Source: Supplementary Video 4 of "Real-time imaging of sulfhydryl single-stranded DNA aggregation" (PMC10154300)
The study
The authors use in situ liquid-phase transmission electron microscopy to watch synthetic single-stranded DNA, with or without a sulfhydryl (-SH) group at each end, in buffer, and ask what disulfide chemistry does to the behaviour and shape of the molecules. No cells are involved.

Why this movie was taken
It is one of a pair comparing two concentrations of the sulfhydryl-modified DNA (SH-ssDNA); this is the 5 µM sample, the other is 0.5 µM. The DNA is in PBS, in a liquid layer about 100 nm thick sealed between two 10-nm silicon nitride membranes. Single greyscale panel, with no stain or fluorescent marker described; contrast comes from the electron beam, at a dose rate of 60 electrons per Å² per s. Images are noisy and DNA contrast is low. Molecules can move out of focus. Playback is 6× real time; the methods give one frame per second, but no clock is printed, so total duration is unsure. Scale bar 20 nm.

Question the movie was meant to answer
At this concentration, what happens over time to the number, size, shape and position of the DNA particles, if anything?

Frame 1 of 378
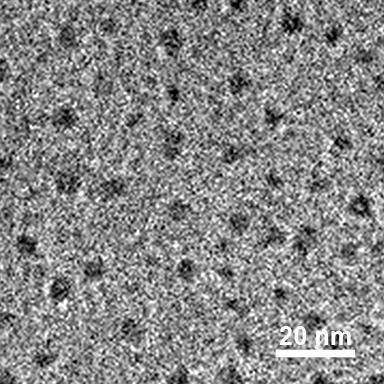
The system is single-stranded DNA in buffer, each strand carrying a sulfhydryl at both ends. A lone strand is a flexible, negatively charged chain, and the salt in PBS screens its charge enough for it to coil and come near its neighbours. Two sulfhydryls can oxidise to a disulfide: joining the ends of one strand closes a loop, whereas joining different strands builds dimers or larger assemblies. Higher concentration should favour links between strands, and the 5 µM sample tests this. The beam is not a neutral observer, since radicals from irradiated water can both form and break S–S bonds and damage DNA.

At the start the DNA is dispersed: roughly 40 compact particles, mostly 3–6 nm across, lie separately over a field about 100 nm wide. A few sit in close pairs, and one has a pale centre that could be a looped strand, though noise or defocus can mimic this. At 5 µM, this volume of liquid should hold only about three strands, so the DNA is probably enriched on the silicon nitride membranes, if all these particles are DNA. Fainter particles may lie out of focus. One frame cannot tell single coils from strands already linked, nor show whether they move.

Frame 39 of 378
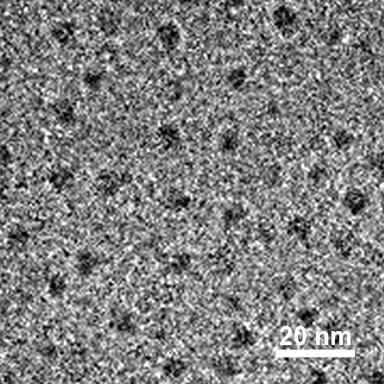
The DNA is held in place rather than diffusing freely. A coil this small would cross the field in well under a millisecond in open liquid, yet most particles keep their neighbours and share a drift of only 1–2 nm, probably of the stage. This supports adsorption to a silicon nitride membrane.

Within this fixed array I see no lasting joining. The particles near the centre and right of centre that look two-lobed in the first frame are single bodies as soon as the first few frames are taken together. The right-hand one stays about 5–6 nm across, so its two lobes were flicker rather than two strands about to link. Its smaller neighbour remains separate.

The number of dark particles hardly changes, about 40 at both ends. A few of the smallest do lose contrast where they sit, most clearly one between the upper left and the centre. No neighbour gains to match, so detachment, defocus or damage is likelier than joining. The pale centre on the right is no longer distinct, which weakens the loop reading.

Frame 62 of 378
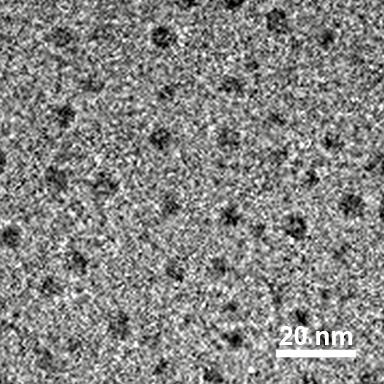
The DNA stays largely anchored over this interval, and I see no new joining between particles. The array drifts together by about 2 nm, while individual particles shift by about 1 nm relative to one another, as a coil tethered at a few points on silicon nitride might do. Close neighbours near the left edge remain separate, so proximity alone does not make strands fuse within these frames.

The DNA right of centre looks ragged at the start and round at the end, but over several frames at a time it is about 6 nm across and equally dense throughout. It has not compacted; single frames flicker enough to mimic it. Its smaller neighbour remains distinct.

The change that lasts is in the smallest particles: two, one toward the upper left and one right of centre, keep losing contrast in place without a neighbour growing. They may be detaching, leaving focus or being damaged by the beam. Elsewhere contrast changes mildly both ways. About 40 dark particles remain.

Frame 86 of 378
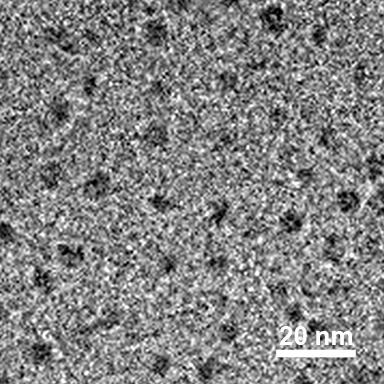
The DNA shows no clear joining or growth in this interval: about 40 dark particles keep their neighbours while the array drifts by 1–2 nm. Close pairs at the left still stay apart, although strands at this spacing might reach each other if their ends were free. Adsorption to silicon nitride, or sulfhydryls already paired, would probably limit further linking.

What does change is the outline of individual particles. The DNA near the centre goes from compact to a ragged, slanted shape without splitting, and one at the lower left broadens into two lobes over the last several frames. Flexible coils pinned at a few points could rearrange this way, though noise accounts for part of it. The body right of centre stays about 6 nm across and equally dense; pale centres come and go in several large particles, too briefly to identify loops.

Its small neighbour fades, returns and fades again, so its present absence is not evidence of fusion.

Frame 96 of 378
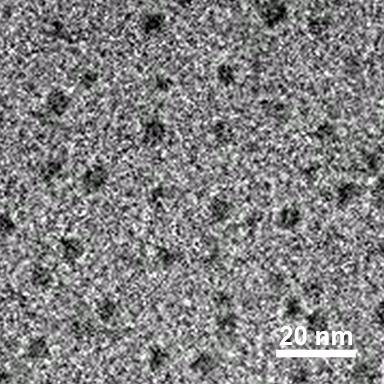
The DNA remains a surface-held array of roughly 40 separate dark particles, with no convincing merger or net growth, and it drifts together by about 2 nm. What changes is how individual coils are folded. The lower-left particle that had broadened draws its two lobes closer into one more compact body, still ragged in outline, while its nearest neighbour remains distinct. The slanted DNA near the centre becomes rounder, then looser and fainter by the end. Such reversals suit a flexible chain shifting between conformations around its attachment points better than stepwise assembly, although noise contributes to the outlines.

Farther down at the lower left, a faint, elongated patch gives way to a rounder particle, its contrast wavering. A loose strand may have coiled up there, or come into focus. Particles near the top darken while others below the centre and at the lower right fade, so there is no consistent loss within this interval that would point to progressive beam damage. A disulfide could stabilise a compact coil, but shape alone cannot show one.

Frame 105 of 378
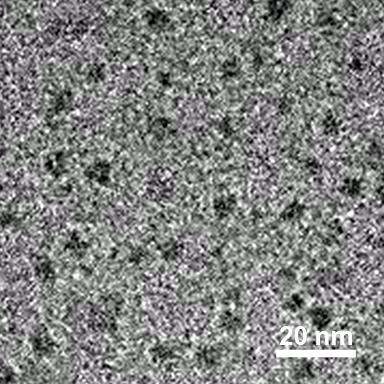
The DNA stays in its surface-held array, drifting together by 1–2 nm, with no sustained merger. The new feature is that small particles gain contrast where there was only a faint trace: one near the upper right strengthens over the second half of the interval, and another emerges beside the upper-central particle. That second pair almost touches, yet a gap remains at the end. Because both appear in place rather than travelling in, they are probably strands settling onto the membrane, coiling up or coming into focus. The close pair at the lower right also stays separate.

Conformations keep reversing. The DNA near the centre that had loosened is dense again, whereas the body right of centre, compact until late, ends weaker and slanted. At the lower left, one particle above the rounded one spreads into a diffuse patch in the last frames. These shapes suggest flexible coils rather than rigidly locked ones, but intramolecular disulfides would still permit such movement, and focus may contribute.

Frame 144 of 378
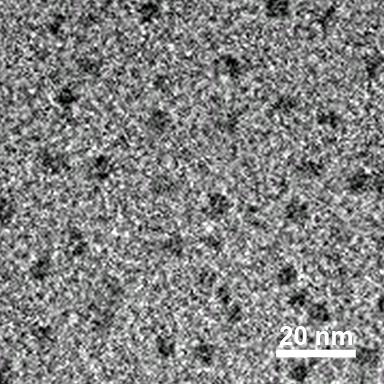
The DNA remains anchored, with roughly 40 dark particles in nearly the same arrangement, but creep of 1–2 nm is bringing two sets of neighbours together. In the upper-central pair the small partner darkens and persists, and the distance between the two centres shrinks from about 6.5 to 4 nm, so by the end they nearly touch. Just left of the lower-right pair, two particles whose centres are about 6 nm apart at first become linked by a faint neck from about frame 125. They look like a chain about 10 nm long, and both ends are still recognisable. Strands that reach each other could form a disulfide, entangle or merely press together on the membrane; the image cannot tell which.

Close spacing still does not ensure joining. The lower-right pair stays separate, as does the third particle just above it. Toward the lower left of centre, a diffuse patch gains contrast beside a body and sometimes appears continuous with it, but ends separate; a strand probably settled or came into focus there.

The DNA near the upper left contracts from a ragged patch into a compact body and keeps that state, so some coils hold a compact form longer than others.

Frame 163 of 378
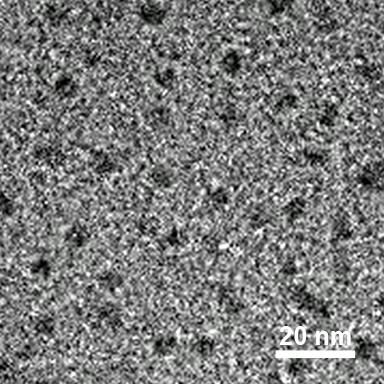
Neighbouring DNA bodies now join in more than one place. At the lower right, the gap between the close pair fills in during the first third of the interval, leaving one continuous body roughly 10 nm or more long and about 5 nm wide. Its length is about that of the two coils laid end to end, so the strands probably bridged where they touched without collapsing into a ball. The third particle just above stays separate.

The upper-central pair also coalesces. A bridge links the two early on, giving a body about 8 nm long around frame 150, and by about frame 160 it has rounded to 5–6 nm with no partner beside it. Its total contrast is then about a third greater than the larger body had alone, close to the sum of the two, so the partner was probably taken in rather than simply fading.

The chain to the left of the lower-right pair also stays continuous at about 10 nm, its neck deepening. Disulfides between strand ends could hold these links, as could entanglement or adhesion on the membrane. All three involve immediate neighbours in an array that otherwise drifts by 1–2 nm, so joining is local.

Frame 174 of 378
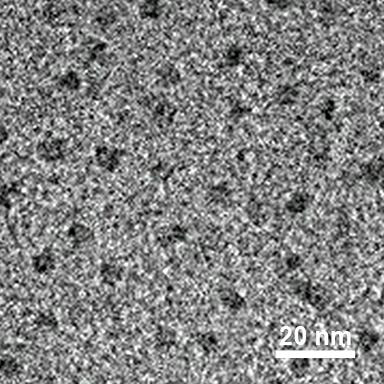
The DNA joined at the lower right stays joined, which makes a lasting link more likely than a chance overlap. It remains one body in almost every frame, but bends, briefly shows two lobes midway, then looks thicker before ending fainter, still roughly 10 nm long. Two flexible coils connected at one or a few points would probably rearrange this way. A disulfide could be that connection, although adhesion or entanglement on the membrane would also serve. The third particle just above remains separate.

The other two joins also hold. The upper-central body stays single and keeps its added contrast, and the chain left of the lower-right body stays in one piece, with most of its density now drawn into one end and a fainter extension at the other.

The body right of centre, loose at first, contracts by about a third of the way through into a compact body 5–6 nm across and largely holds that state. Two neighbours on the left also gain density yet keep their gap, so they probably coil or come into focus independently. The rest of the array drifts by 1–2 nm, with no new merger.

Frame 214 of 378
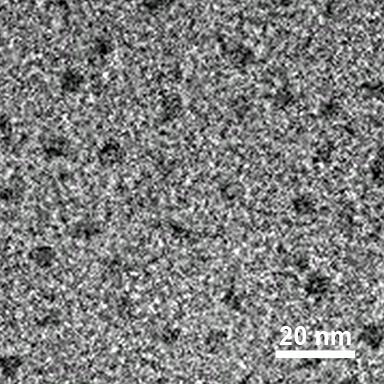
The DNA joined at the lower right stays one body and now draws together. Beneath frame-to-frame flicker it shortens gradually, from about 10 nm long at the start to about 8 by 6 nm at the end, near the midpoint of the earlier body. Two strands held at one or a few points could collapse into a shared coil this way, and the lack of re-separation favours a durable connection. A disulfide fits, but so do entanglement and surface adhesion; loss of contrast from one end could also mimic shortening. The particle just above flickers yet remains distinct, so it was not taken in.

The DNA near the centre goes the other way, from a rounder body to a thin, slanted strand-like shape late in the interval, probably a coil loosening on the membrane, although noise may lengthen it. At the lower left, another body spreads into a broad, lobed patch. The body right of centre remains compact. Elsewhere the anchored array drifts by 1–2 nm, and I see no new merger. A pale-centred ring near the centre appears too briefly to call a loop.

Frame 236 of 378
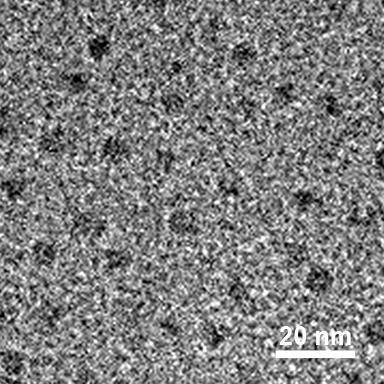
The DNA joined at the lower right now holds its compact state, which suggests the collapse was more than a passing fold. It loosens and slants briefly about a third of the way through, then rounds up again and stays a single body 6–7 nm across, with no return to two lobes. A lasting link, perhaps a disulfide, with the coils packed around it would explain this, as would entanglement or adhesion to the membrane. The small particle above it is distinct mid-interval and then almost lost, but the body does not grow to match, so uptake is not shown.

Near the upper left, a weak particle becomes a dense body 5–6 nm across early on and remains so. Its nearest neighbour stays separate, so this is probably coiling, settling or refocusing rather than joining. The thin shape near the centre was short-lived: that DNA alternates between round, flattened and diffuse. The rest of the array remains anchored, drifting 1–2 nm, with no new merger.

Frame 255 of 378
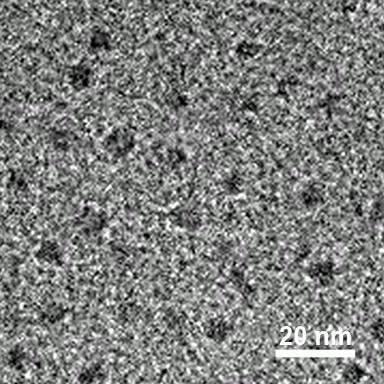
The DNA stays anchored and the joined body at the lower right remains single, so its collapse has now outlasted two intervals. It stays 6–7 nm across without splitting, while the small particle just above reappears repeatedly beside it and is only faint at the end. That rules out the earlier possibility that the body had taken it in. The body shows a pale centre in some frames and fills in again between them, which a loosely packed coil could do; noise or focus could too, so I would not call it a closed loop.

Near the upper left, the weaker of two neighbours becomes a dense particle about 5 nm across by mid-interval and holds that state, still clearly separate from the other. It probably coiled or came into focus. At the lower left, one particle instead fades to a trace from mid-interval on, with no neighbour growing to match, so unfolding, detachment, defocus or beam damage is likelier than joining. The array drifts about 2 nm, with no new merger.

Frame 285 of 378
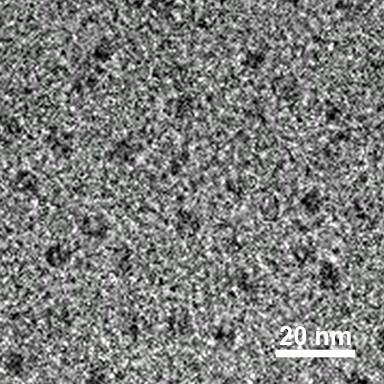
The DNA stays anchored, and a contact between two neighbours near the upper left does not become a lasting join. From about a third of the way through, the lower strand stretches toward the upper one and the two form a thin, slanted chain; by the end the upper one is compact again and the lower is ragged and faint. Flexible coils with fixed attachments could touch and withdraw this way. Unlike the lower-right pair, no link held.

At the lower left, DNA that had spread into a lobed patch now surrounds a pale centre, with an uneven rim about 6 nm across. The pale centre recurs in the same place over most of the interval, so it is more than single-frame noise. A chain closed end to end by a disulfide would look like this, as would an open coil lying in an arc, or a defocused particle; the body right of centre, imaged at the same setting, stays filled.

The joined body at the lower right stays single and about 6.5 nm across, its apparent fading midway being brief flicker. The DNA near the centre rounds up to about 6 nm, then loosens. The array drifts 1–3 nm, with no net growth.

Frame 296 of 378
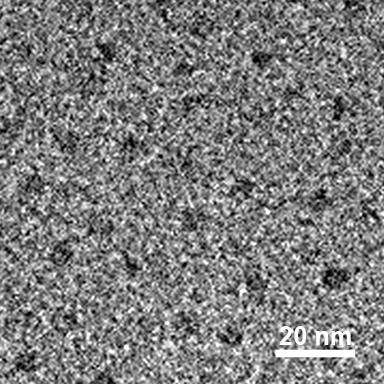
The DNA joined at the lower right changes shape without coming apart. Its long axis, which ran up and down the field at first, becomes indistinct about midway as the body spreads, then ends lying sideways, roughly 7 by 5 nm, about a quarter-turn from where it began. The outline reverses its proportions with little change in size, so the strands probably repack around a persistent connection, or the body pivots on a surface contact. Either suits a disulfide, entanglement or adhesion.

Near the upper left, the slanted chain between two neighbours reappears early, but its lower part then fades and returns only weakly, so contact still does not become a lasting join.

The DNA just left of the right-of-centre body broadens to about 5–6 nm from mid-interval, then flattens. A thin line between these two at the end appears only once, too briefly to call a bridging strand. The array drifts 1–2 nm, with no new merger or net growth.

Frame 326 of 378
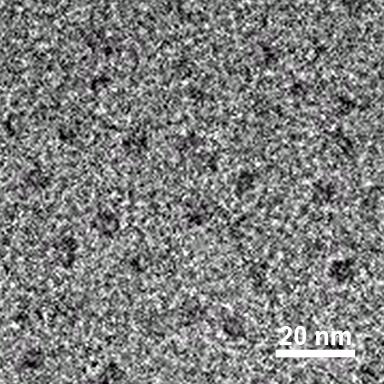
The DNA joined at the lower right stays a single body, but its shape is more changeable than I implied. It stands upright early on, rounds up, lies sideways again midway, then ends compact, about 6 nm across. I would now read the earlier quarter-turn as one of many reversible fluctuations rather than a directed rotation. The strands probably repack around a link or surface contact that persists; a disulfide remains possible but unproven.

The right-of-centre DNA tightens into a dense body 4–5 nm across for the first half, then loosens to a ragged patch. The thin line toward its left neighbour does not return, so it was probably noise.

Near the upper left, the lower partner regains contrast, yet a gap remains. A small particle near the upper right also strengthens and persists in the later frames, without obvious arrival from elsewhere, so coiling, settling or refocusing is likely. The array drifts 2–3 nm, with no new lasting merger or net growth.

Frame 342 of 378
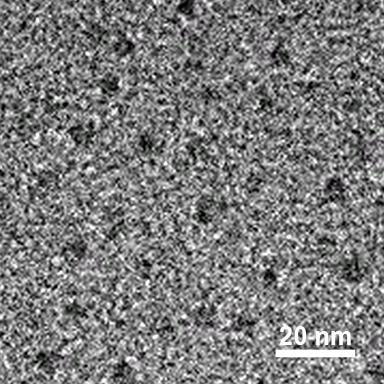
The DNA joined at the lower right stays single and about 6.5 nm across. It looks slanted or diffuse in some late frames, but over several frames at a time its area and contrast hold, so this is flicker or small rearrangement rather than real loosening. A disulfide or surface adhesion would explain such persistence. The small particle above it keeps reappearing as a separate patch.

Its neighbour to the left, the body formed earlier from two particles, contracts: its projected area falls by about a third over the second half, leaving a more compact, upright body about 5 nm across. The joined strands probably packed closer, although lost contrast at the ends could contribute.

Near the upper left, the broad upper partner resolves into two patches about 6 nm apart. The original body keeps nearly all its contrast, so it did not simply split in half; a second strand has more probably settled, coiled or come into focus beside it, touched it, and not joined. The lower partner is compact, with a clear gap to both. The anchored array drifts 2–3 nm, with no new merger or net growth.

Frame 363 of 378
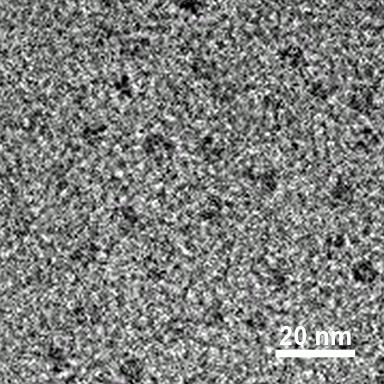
The DNA joined at the lower right stays one body about 6.5 nm across. Its outline wavers from frame to frame, but a pale centre now recurs at the same place through much of the interval, so it is probably not noise alone. Loose packing with the chains lying around the edge, a closed loop, or a change of focus would all look like this; the movie cannot say which. The small particle above it nearly vanishes, then returns distinct, still separated by a gap.

The neighbour to the left stretches upright to about 5 nm and ends as a faint smear, so its compact state was not fixed, though defocus may contribute. At the lower left, a broad body about 6–7 nm across still shows a patchy rim around a paler interior.

Near the upper left, the lower partner stays dense while the upper one becomes diffuse, and the fainter patch beyond it persists without joining. The array drifts 2–3 nm together, so the DNA is still anchored, with no new merger or net growth.

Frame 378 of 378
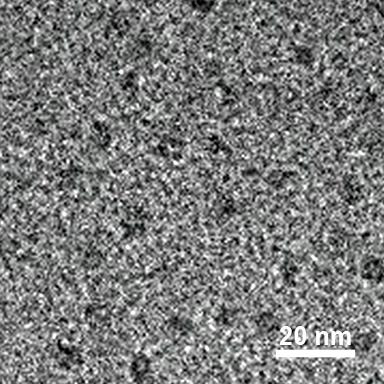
The movie ends with the DNA still anchored and no new join. The pair joined at the lower right flickers in single frames but ends as one body 6–7 nm across without splitting. Its pale centre recurs, and the lower-left body keeps a patchy rim around a paler interior, so some DNA may now lie as a ring or arc; focus could mimic this, and neither is proof of a closed loop. The small particle above reappears midway and fades again, while the neighbour to the left stays upright and ragged.

Near the upper left, both partners are compact in the middle frames, then loosen, always with a gap between them.

Over the whole movie, strands at the membrane keep coiling, loosening and creeping a few nanometres, and three neighbouring pairs join: one at the lower right, one just left of it, and one in the upper centre. The total number falls only modestly; mostly the particles grow paler, through fading or defocus rather than aggregation. Adsorption probably restricts encounters. Whether disulfides hold these pairs cannot be read from the images.

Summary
The sulfhydryl-modified DNA stays as a dispersed array of flexible coils, probably adsorbed to silicon nitride. The array drifts together, ending about 16 nm from where it began, probably with the stage. Within it particles creep individually: about 1 nm relative to the rest in 24 frames and typically 3–4 nm by the end. At a nominal one frame per second the movie lasts about 378 s. Averaged over several frames, roughly 58 particles are detectable in the field at the start and 48 at the end; the darker ones fall from about 42 to 25 because contrast declines.

Coils repeatedly compact, stretch and loosen in place. Three neighbouring pairs join. In the upper centre a small partner is bridged at about frame 144 and absorbed by 160, with the pair's total contrast roughly conserved. At the lower right the gap fills around frame 150; that body starts over 10 nm long, shortens to about 8 nm by 214 and then stays about 6.5 nm. Just left of it, two particles link through a neck from about 125 and become one elongated body. Contact near the upper left around 265–300 does not last. From about frame 260 one lower-left body shows a recurring pale centre.

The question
The movie answers this partly. Number falls only modestly, and what falls most is contrast. Size shows no general growth; the exceptions are the joined pairs. Shape fluctuates reversibly. Positions are nearly, but not entirely, fixed: slow creep is what brings neighbours together.

Joining is local and pairwise (frames 125–165), and no body grows by repeated additions. In the companion movie at 0.5 µM, dark particles are about half as dense on the field as here at the start (about 24 against 51 per 10,000 nm²). In the movie of unmodified DNA, bodies this dark are essentially absent. That fits sulfhydryl chemistry helping compact or linked particles form, but that movie's concentration and focus may differ. This movie does not itself show a disulfide.

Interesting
1. The DNA seems concentrated at the membrane: about 40 dark particles where 5 µM predicts roughly three strands. Other nanoparticles near silicon nitride also move orders of magnitude more slowly than in bulk water [PMC13235647]. I am fairly confident of surface holding, less so that every particle is one strand. Buffer-only controls, tilting to find particle height, and passivated membranes would test this.

2. The joins differ in outcome: the upper-central partner is taken into a round body within about 15 frames, whereas the lower-right pair stays elongated for about 50 before compacting. I am moderately confident of the joining, but not of its chemistry; the beam alone can fuse clustered gold nanoparticles in water [PMC3502471], and one-electron reduction can cleave disulfides [PMC10306091]. Thiol-blocked DNA, a reducing agent and lower dose would test this.

3. DNA contrast declines by about a third. At the stated dose rate, continuous exposure would total about 23,000 electrons per Å², so chain scission is plausible, as are defocus and thicker liquid. I am confident of the decline, not its cause. Refocusing, varying dose, and comparing fresh areas after equal waits would separate these.

4. Late pale centres, in the lower-left body and in the joined lower-right one, recur in independent sets of frames while a neighbour stays filled. They may be rings or arcs of DNA, possibly closed by a disulfide; local focus is the main alternative. A focal series would decide.

